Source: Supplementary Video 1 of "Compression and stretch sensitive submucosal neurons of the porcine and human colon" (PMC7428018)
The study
The authors dissect out the inner submucosal plexus, a nerve network in the gut wall, apply compression or stretch to single ganglia, and record from the neurons with fluorescent dyes.

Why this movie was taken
It is the example recording of the compression stimulus, in a submucosal ganglion of the pig proximal colon. Krebs solution is injected into the ganglion through a micropipette (500 ms pulse in the methods). The ganglion is stained with Di-8-ANEPPS, a voltage-sensitive dye that inserts into membranes, so cell outlines are visible and fast fluorescence changes report membrane potential. Top: grey-scale image of the ganglion, with a white square marking one neuron. Bottom: the signal trace from that neuron, drawn in full throughout; a running red point marks elapsed time from 0 to 1.6 s. Slow motion; original length 1.6 s, camera rate 1.25 kHz in the methods. No scale bar is visible.

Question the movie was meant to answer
What happens to the shape of the ganglion and its neurons, and to the electrical signal of the marked neuron, during the recording with intraganglionic injection?

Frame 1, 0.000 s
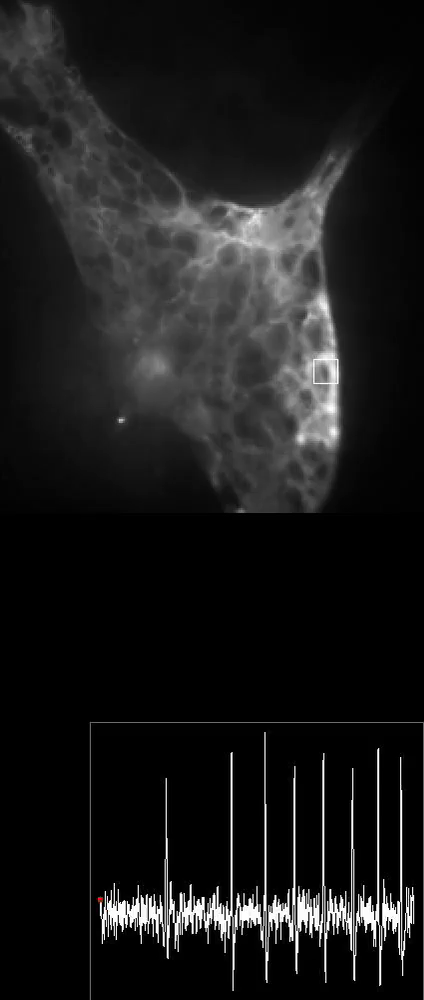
This is a resting submucosal ganglion, a cluster of enteric neurons and glia whose nerve strands run off at its corners toward neighbouring ganglia. Di-8-ANEPPS sits in the plasma membranes, so the neuron cell bodies appear as dark, rounded profiles in a bright mesh of membrane, probably their own together with that of glia and neurites packed between them. In the gut, this plexus helps control epithelial secretion and local blood flow. Its neurons are deformed as the wall contracts and the mucosa moves, and some enteric neurons are known to fire in response to such deformation.

The injected Krebs solution should swell the ganglion from within and press on its cells, testing whether the marked neuron, lying at the ganglion's edge, converts that strain into action potentials. For now its outline and those of its neighbours are smooth, with no sign of displacement, and this frame gives the reference shape.

The trace, already drawn in full, shows that the neuron is silent at this instant, its signal within baseline noise. It will fire eight brief spikes: one at about 0.34 s, then seven from about 0.67 s at fairly regular intervals. Whether they follow deformation must be judged against the coming frames.

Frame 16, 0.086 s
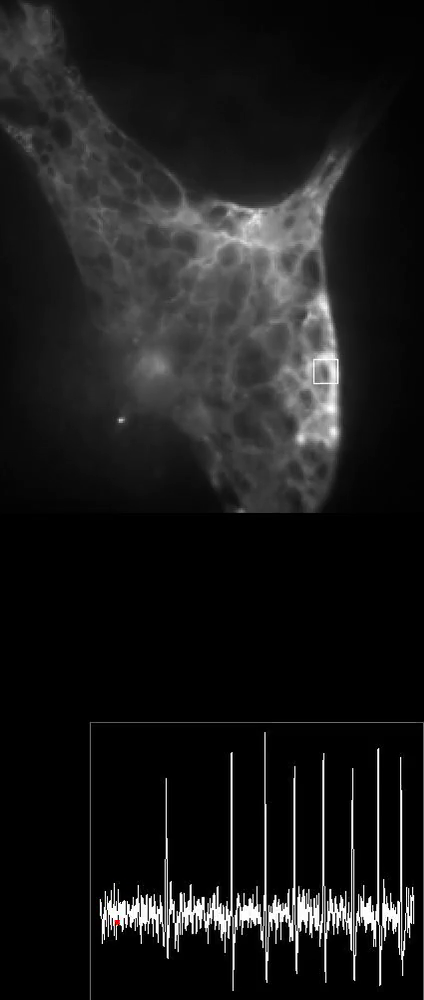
The ganglion is still mechanically at rest. Its border, nerve strands and the dark cell-body profiles keep their shape and position through these 86 ms, so either the Krebs pulse has not started or its pressure has not yet visibly strained the tissue.

The marked neuron fires no action potential in this time. Its Di-8-ANEPPS signal only fluctuates within the baseline noise, which could still hide small subthreshold changes such as synaptic potentials.

This silence is weak evidence that the cell is quiet without a stimulus, because the stretch is shorter than the gaps of roughly 0.12 to 0.17 s between spikes in its later train. The more useful test will be whether the ganglion deforms before the first spike at about 0.34 s.

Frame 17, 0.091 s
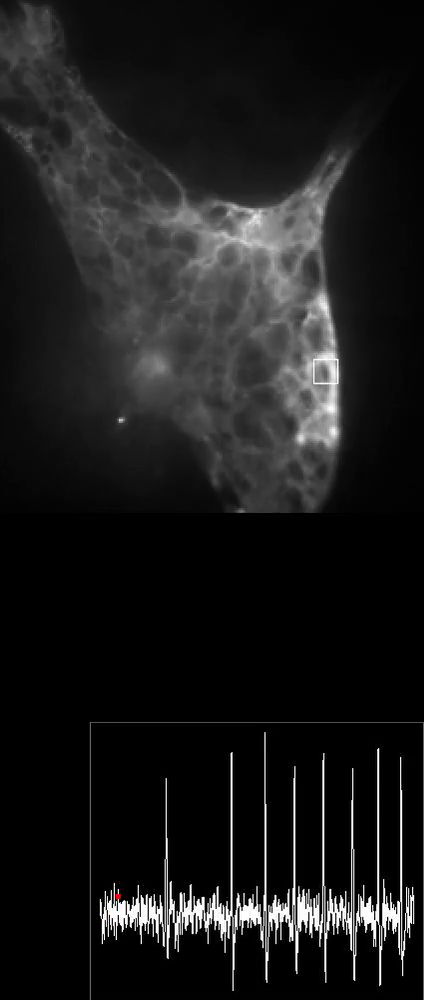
The system did not visibly change in these few milliseconds. The ganglion keeps its resting form, with no shift in its border, in the nerve strands or in the outlines of the marked neuron and its neighbours, so no strain from the injection can be seen yet.

The marked neuron remains silent. Its Di-8-ANEPPS signal rises between the two moments, but only by about a fifth of the height of its first spike and within the noise band. This is therefore not evidence of depolarisation and is probably recording noise, although a small synaptic potential could not be told apart from it. At 1.25 kHz the interval, just under 6 ms, spans about seven camera samples, enough to catch an action potential lasting a few milliseconds, so the absence of a spike here is reliable even though the interval is too short to say anything about firing rate.

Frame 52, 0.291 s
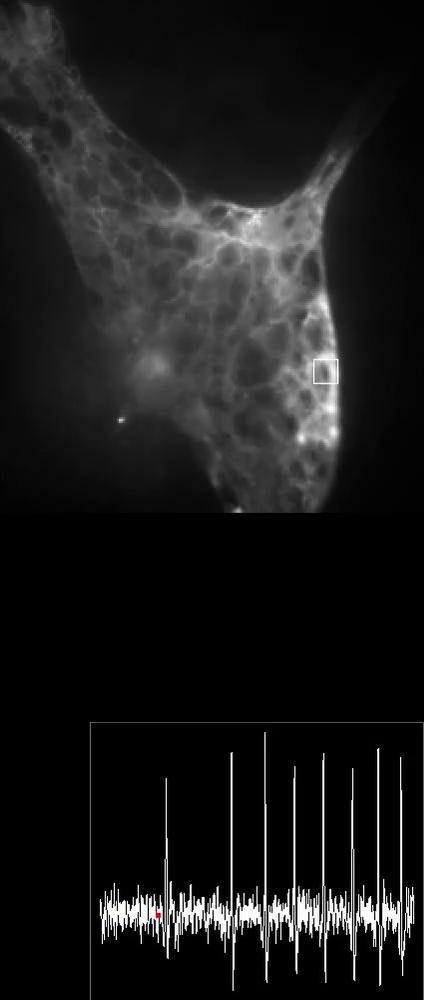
The ganglion begins to deform. It is still until about 0.24 s; then the cells at its end opposite the nerve strands start to move, and by 0.291 s they have shifted by roughly an eighth of a small cell body's width, mainly inward along the ganglion. Cells a little nearer the marked neuron follow from about 0.27 s, while the middle of the ganglion and the marked neuron itself have not moved measurably. Strain that starts at one end and spreads inward is what Krebs solution entering there should produce, although the pipette tip and the pulse are not marked. The outer border hardly changes. In the stomach of the guinea pig, too, such an injection changes ganglion area very little (PMC4630284), so the load is probably compression and shear between cells more than swelling of the outline.

The marked neuron remains silent, its Di-8-ANEPPS signal staying within baseline noise, with no sustained depolarisation visible above that noise. It has been quiet for about 0.29 s, longer than the gaps within its later train, so a lack of firing at that rate before the stimulus is better supported than before. Slower spontaneous firing is not excluded.

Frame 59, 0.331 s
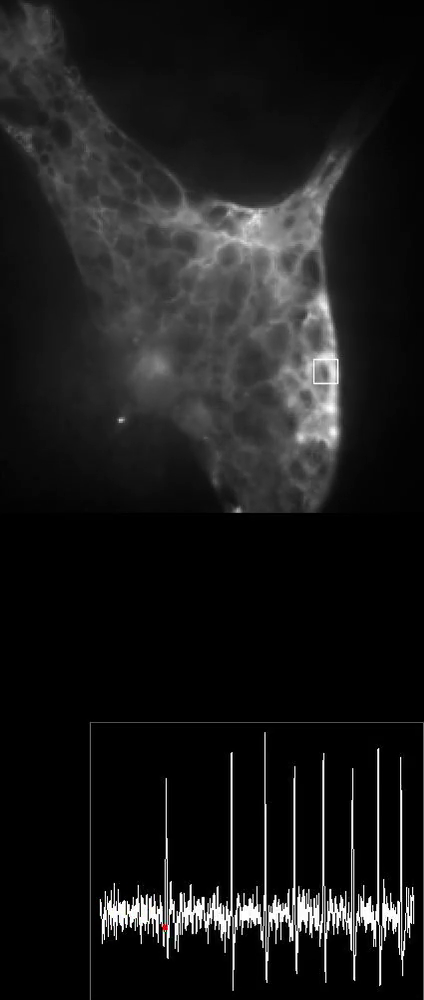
The deformation spreads through the ganglion toward the marked neuron, which has still not fired. Over these 40 ms the cells at the end opposite the nerve strands complete most of their first shift, the cells beside the marked neuron move by about a tenth of a cell width, and the middle of the ganglion starts to follow. The tissue just around the marked neuron has now been displaced slightly, by only a few per cent of a cell width. The neuron is therefore inside the moving, dynamic phase of the strain, probably driven by the entering Krebs solution.

Its Di-8-ANEPPS signal sits slightly below its mean in the last 10 ms or so, still within the noise, and shows no resolvable depolarising ramp toward threshold. The spike, due within several milliseconds, will therefore probably rise abruptly from near rest.

Strain thus precedes this first spike, by about 80 to 90 ms at its far end and by a few tens of milliseconds near the cell. That order fits a mechanical trigger, either at the cell body or on neurites in the part already moving. Spontaneous or synaptically driven firing is not excluded, because one spike cannot establish the cause.

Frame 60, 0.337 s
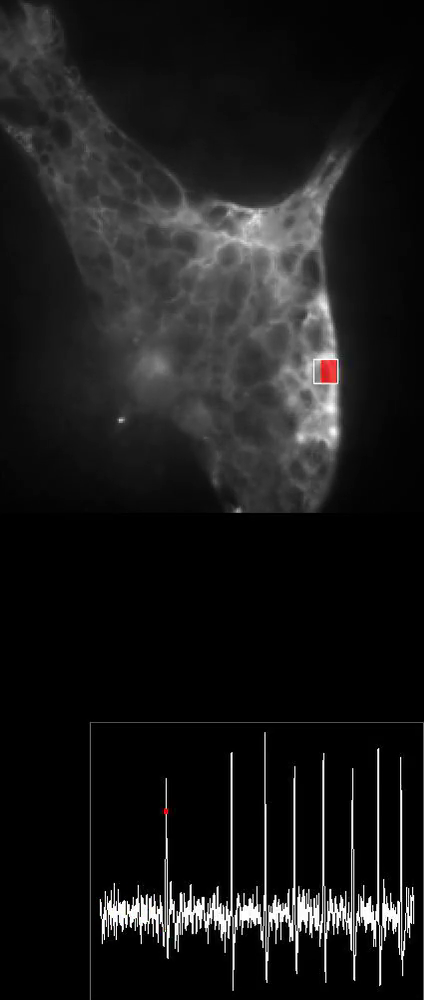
The marked neuron now fires its first action potential, while the ganglion around it is being deformed. Within 6 ms its Di-8-ANEPPS signal climbs from just below baseline to about three-quarters of the spike's full height, without a visible ramp beforehand. So abrupt a depolarisation fits regenerative opening of voltage-gated sodium channels, as in other neurons. These two moments do not show whether the membrane is still depolarising or already repolarising. The fill over the marked square is an added overlay that coincides with the spike, and it hides the cell, so the neuron's own shape cannot be judged at this instant.

Around it, the cells keep the displacement they have gained, and the shift is still growing in the middle of the ganglion. The spike comes about 0.1 s after the first movement. In other work mechanosensitive enteric neurons typically fire during this dynamic phase of an injection, and in the mouse they still do so when synaptic transmission is blocked (PMC3388088). A mechanosensitive response is therefore likely here, but a single spike could still be spontaneous or synaptic.

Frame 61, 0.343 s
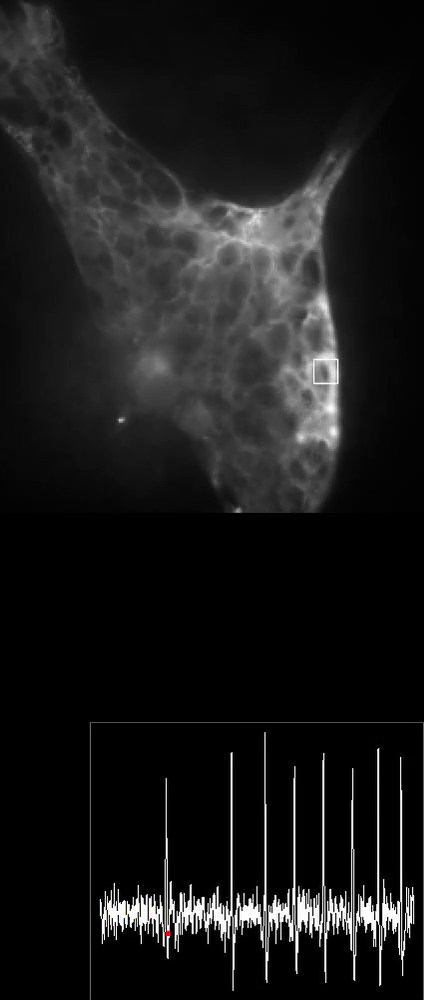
The marked neuron has already repolarised, so its first action potential is over within these 6 ms. Its Di-8-ANEPPS signal falls from about three-quarters of spike height to slightly below the baseline mean. In other neurons, so fast a return reflects sodium-channel inactivation together with the opening of voltage-gated potassium channels, and that is probably what happens here.

The value at this instant still lies within the noise. However, the trace dips clearly below the noise band beside the spike, which suggests a brief afterhyperpolarisation as potassium conductance outlasts the spike. Filtering of the optical signal could also produce such an undershoot; comparable recordings with this dye were filtered to pass 10 to 180 Hz (PMC3388088).

With the overlay gone, the neuron's narrow, dark cell body is visible again and is only slightly displaced. Cells between it and the far end of the ganglion stay shifted by about a tenth of a cell width. The spike therefore passed while the neighbourhood was under strain, which fits a mechanical trigger without proving one.

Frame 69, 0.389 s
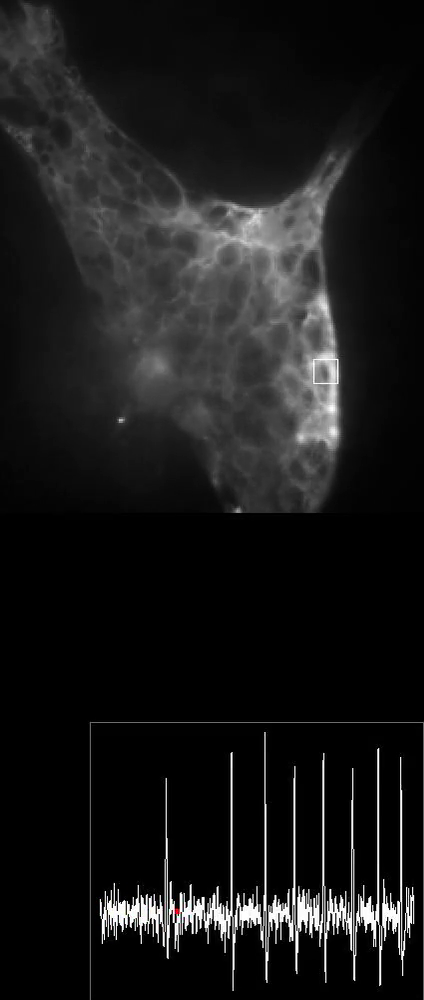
The marked neuron has settled back to rest after its single action potential and does not fire again in these 46 ms. Its Di-8-ANEPPS signal recovers from the post-spike dip to slightly above the baseline mean by about 0.36 s, falls below it again near 0.38 s, and ends close to it. These swings are about the size of the ordinary noise. Any afterhyperpolarisation resolved here is therefore brief, about 20 ms at most, which fits quickly closing potassium channels. A slow, shallow one, such as the calcium-activated potassium current of some enteric neurons, could be hidden by noise or removed by filtering.

The ganglion is still deforming. Cells at the end opposite the nerve strands hold the shift they gained, while those in the middle move further and the tissue on the strand side of the marked neuron is now displaced too. The strain front is thus passing the neuron, yet it stays silent. If strain triggered the first spike, the response was brief and did not continue with the growing load.

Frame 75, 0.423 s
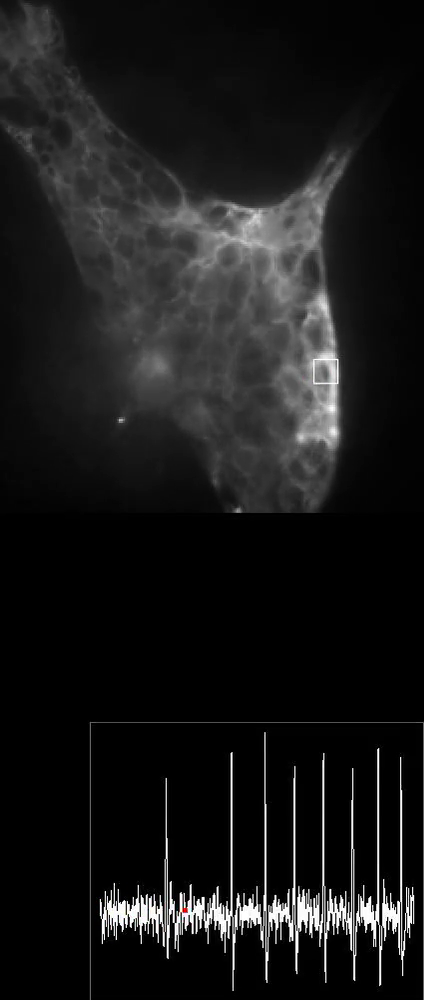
The marked neuron stays at rest and fires no further action potential in these 34 ms, although the deformation keeps spreading past it. Its Di-8-ANEPPS signal dips slightly, rises a little at about 0.406 s, dips again and ends near the baseline mean, all within the noise. A small patch of the overlay appears at one corner of the marked square at about 0.406 to 0.411 s without a spike. The overlay probably marks pixels that cross a signal threshold, so it cannot by itself be read as firing. A small local synaptic depolarisation is not excluded, but noise, or a bright membrane moving across a pixel, explains it more simply.

Cells on the strand side of the neuron are shifting now, and the dark profile of a close neighbour is losing contrast, probably because it tilts or leaves the focal plane. The neuron has been silent for about 80 ms since its spike. That is still shorter than the gaps in its later train, so this silence alone does not yet set the first spike apart from that rhythm.

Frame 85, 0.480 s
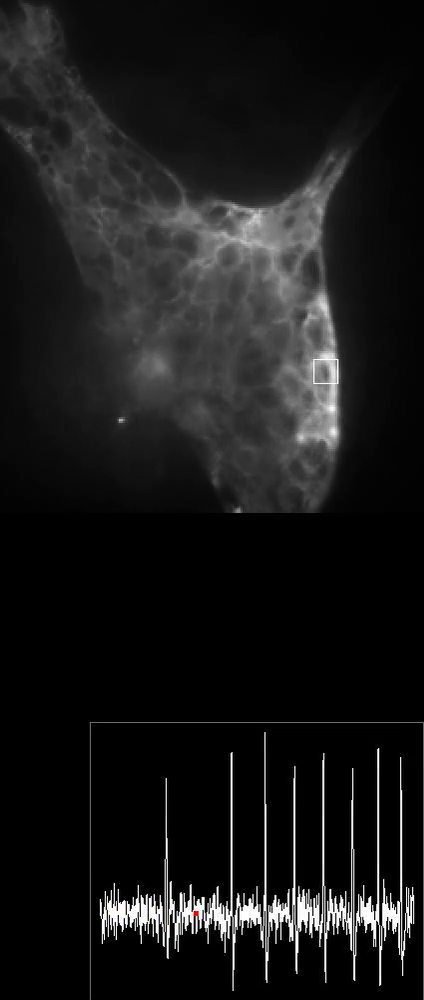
The marked neuron stays at rest while the ganglion approaches its full deformation. Over these 57 ms the upper middle of the ganglion and the tissue next to the neuron shift further, so that strain now extends from the end opposite the nerve strands through most of the ganglion. The shift remains largest at that end, about a fifth of a small cell body's width, and is less than a tenth around the marked neuron. Its Di-8-ANEPPS signal dips at about 0.434 to 0.440 s, rises above the mean by 0.469 s and ends close to it. This is all within the noise, so no depolarisation building toward threshold can be resolved.

The neuron has now been silent for about 0.14 s since its spike, as long as a typical gap in its later train, and its next spike is still about 0.19 s away. The first spike therefore stands apart from that rhythm. Because it fell early in the loading and nothing followed as the strain grew, it may be a brief response to the onset of compression, as rapidly adapting enteric neurons give in other work (PMC3388088).

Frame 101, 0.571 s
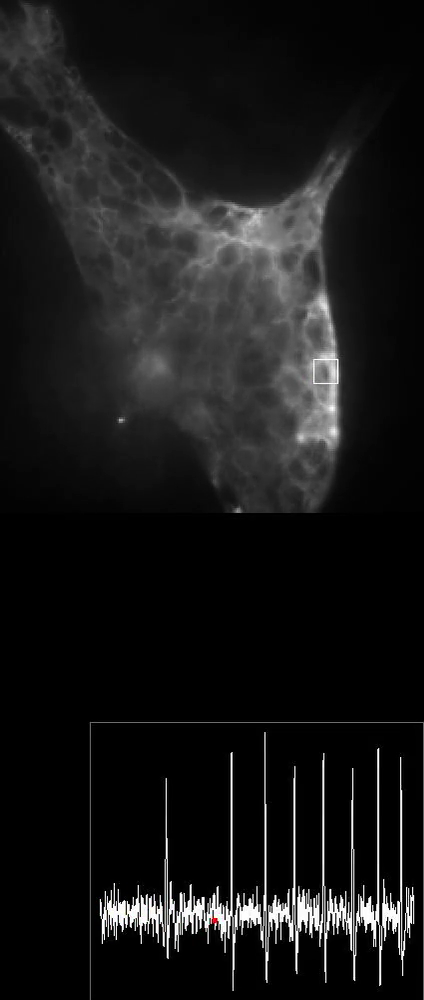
The ganglion now holds a nearly steady deformation and the marked neuron stays silent in it. Over these 91 ms the cells around the neuron and at the end opposite the nerve strands keep their displaced positions, with only a little further drift in the upper middle of the ganglion. The loading phase is thus essentially over. The whole field has also dimmed by about a tenth, including empty areas and distant strands, so this cannot be read as a voltage change.

The neuron's Di-8-ANEPPS signal wanders above the mean, dips at about 0.526 s, recovers and ends slightly below it, all within the noise. No sustained depolarisation toward threshold can be resolved.

The neuron has now been silent for about 0.23 s since its first spike, longer than any gap in its later train. Steady compression therefore does not make it fire here, and the first spike looks like an isolated event tied, at most, to the moving phase. If strain matters to this neuron, its rate of change is probably the better stimulus, but one cell in one trial cannot settle that.

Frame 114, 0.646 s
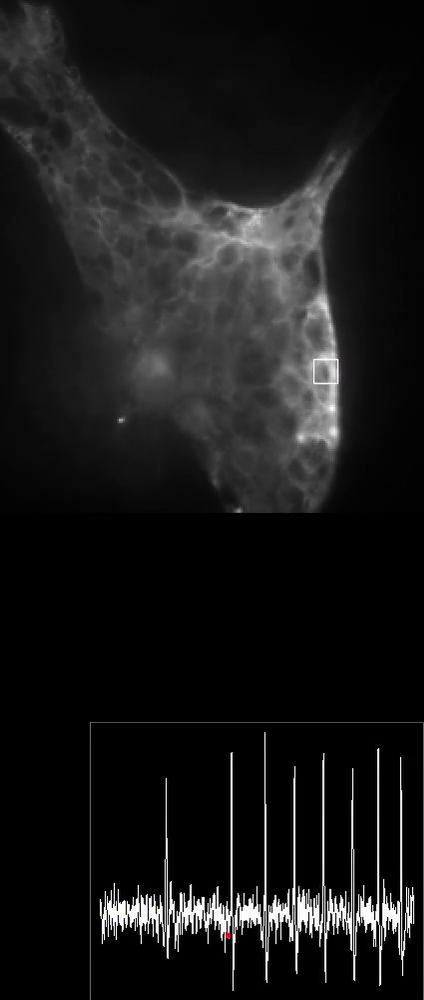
The ganglion begins to recoil, just before the marked neuron starts its train. The held deformation ends at about 0.62 s; by 0.646 s the cells at the end opposite the nerve strands have already returned by roughly a quarter to a third of their shift, while the middle has only started to move back. This reversal probably means that inflow has stopped and the injected fluid is spreading or leaking away, although the end of the pulse is not marked.

The marked neuron is about 20 ms from firing. Its Di-8-ANEPPS signal rises above the mean by 0.583 s, then drifts lower and ends near the bottom of the noise band, offset by roughly a seventh of the coming spike's height. There is thus no visible ramp toward threshold. A small inhibitory input could produce the dip, but noise is the simpler reading. The signal also sat low before the first spike, so filtering that spreads a dip to both sides of each spike is possible too.

The tissue is therefore moving again before the train begins, this time with the load coming off.

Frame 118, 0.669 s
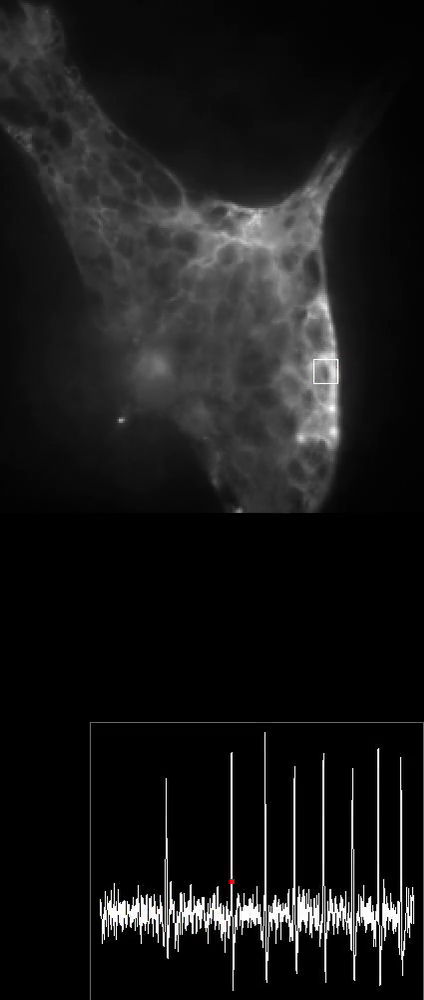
The marked neuron fires the first action potential of its train, about 0.33 s after its isolated spike and some 40 ms after the ganglion began to recoil. Its Di-8-ANEPPS signal recovers from the earlier dip to near baseline by 0.651 s and is still slightly low at 0.657 s. It then reaches about half of spike height by 0.663 s and falls to about a fifth by 0.669 s. The signal therefore rises from near rest without a resolvable ramp, and by the end the membrane is probably repolarising, with the trace's deeper undershoot still to come. As with the first spike, sodium-channel opening followed by potassium-channel opening would explain this.

The spike falls in the fastest part of the recoil, when the cells at the end opposite the nerve strands have lost about half of their shift and those beside the neuron are moving back. Cultured myenteric neurons can fire again when a probe is withdrawn, at burst rates similar to those at loading (PMC4569744). Unloading is therefore a likely trigger here, but a delayed synaptic or intrinsic response to the earlier compression would give the same timing.

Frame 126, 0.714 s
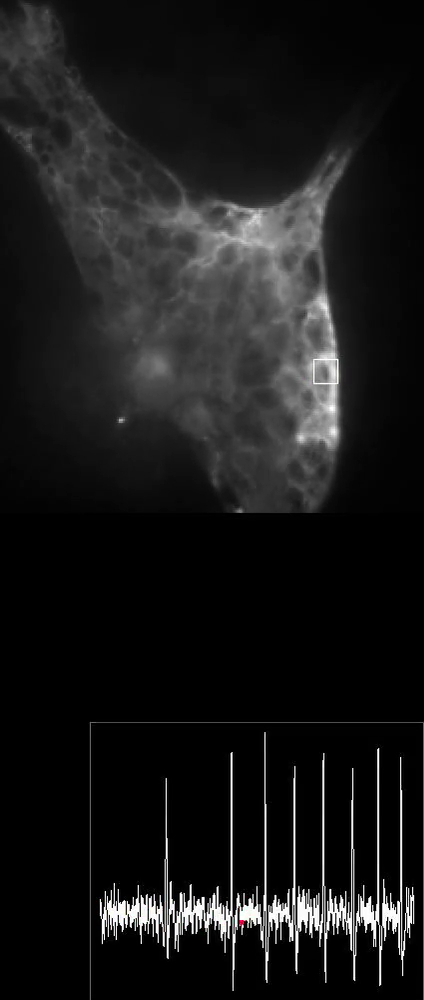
The marked neuron completes its action potential and returns to rest, now in the interval before the next spike of its train, about 0.13 s away. By 0.674 s its Di-8-ANEPPS signal has crossed baseline to about a fifth of spike height below it. It is back slightly above the mean by 0.686 s, then stays within the noise and ends a little low.

The undershoot therefore lasts under about 20 ms, as after the first spike, although the trace draws it deeper this time. Stronger potassium-channel opening could deepen it, but so could filtering of a taller spike. Because this dip fades so early, it probably does not set the train's spacing of roughly 0.15 s by itself. A slower hidden potassium current or repeated excitatory drive could do so.

The ganglion's fast recoil is ending. The cells at the end opposite the nerve strands have recovered most of their shift by 0.71 s, whereas the upper middle still keeps about three-quarters of its displacement. Such a quick elastic return followed by a slower one fits fluid that redistributes gradually between the cells.

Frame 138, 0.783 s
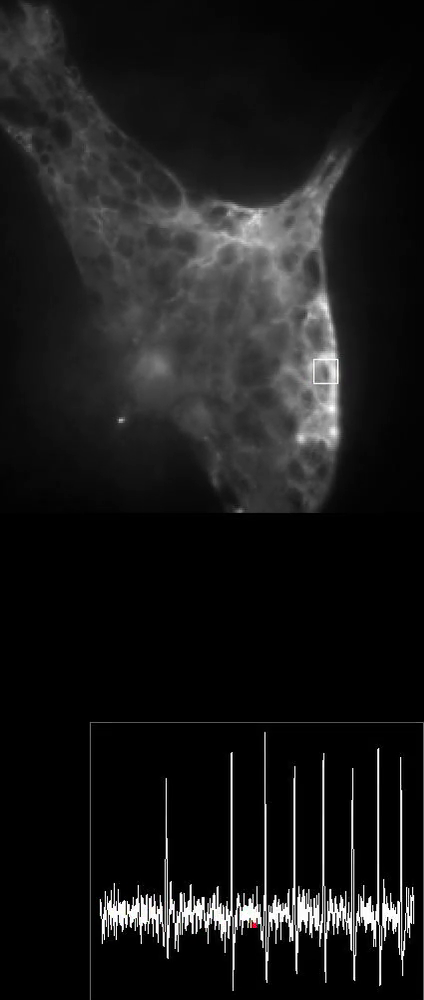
The marked neuron stays silent between the first and second spikes of its train, with about 0.12 s elapsed since the first spike and roughly 55 ms left before the next. Its Di-8-ANEPPS signal climbs from slightly low to just above the mean between about 0.737 and 0.760 s, then falls below the mean by 0.783 s. These swings are only about a twentieth of spike height and lie within the noise.

If the neuron were pacing itself by a slow depolarisation, its membrane should drift upward across this gap. No such drift appears, although noise or filtering could hide a few millivolts. A brief trigger just before each spike, synaptic or mechanosensitive, remains possible.

The ganglion relaxes only slowly now. Cells around the marked neuron and in the middle of the ganglion are still displaced by roughly a twentieth of a cell width and creep back toward their resting places. There is no new jolt in this gap, so whatever keeps the neuron near threshold is not a fresh visible movement.

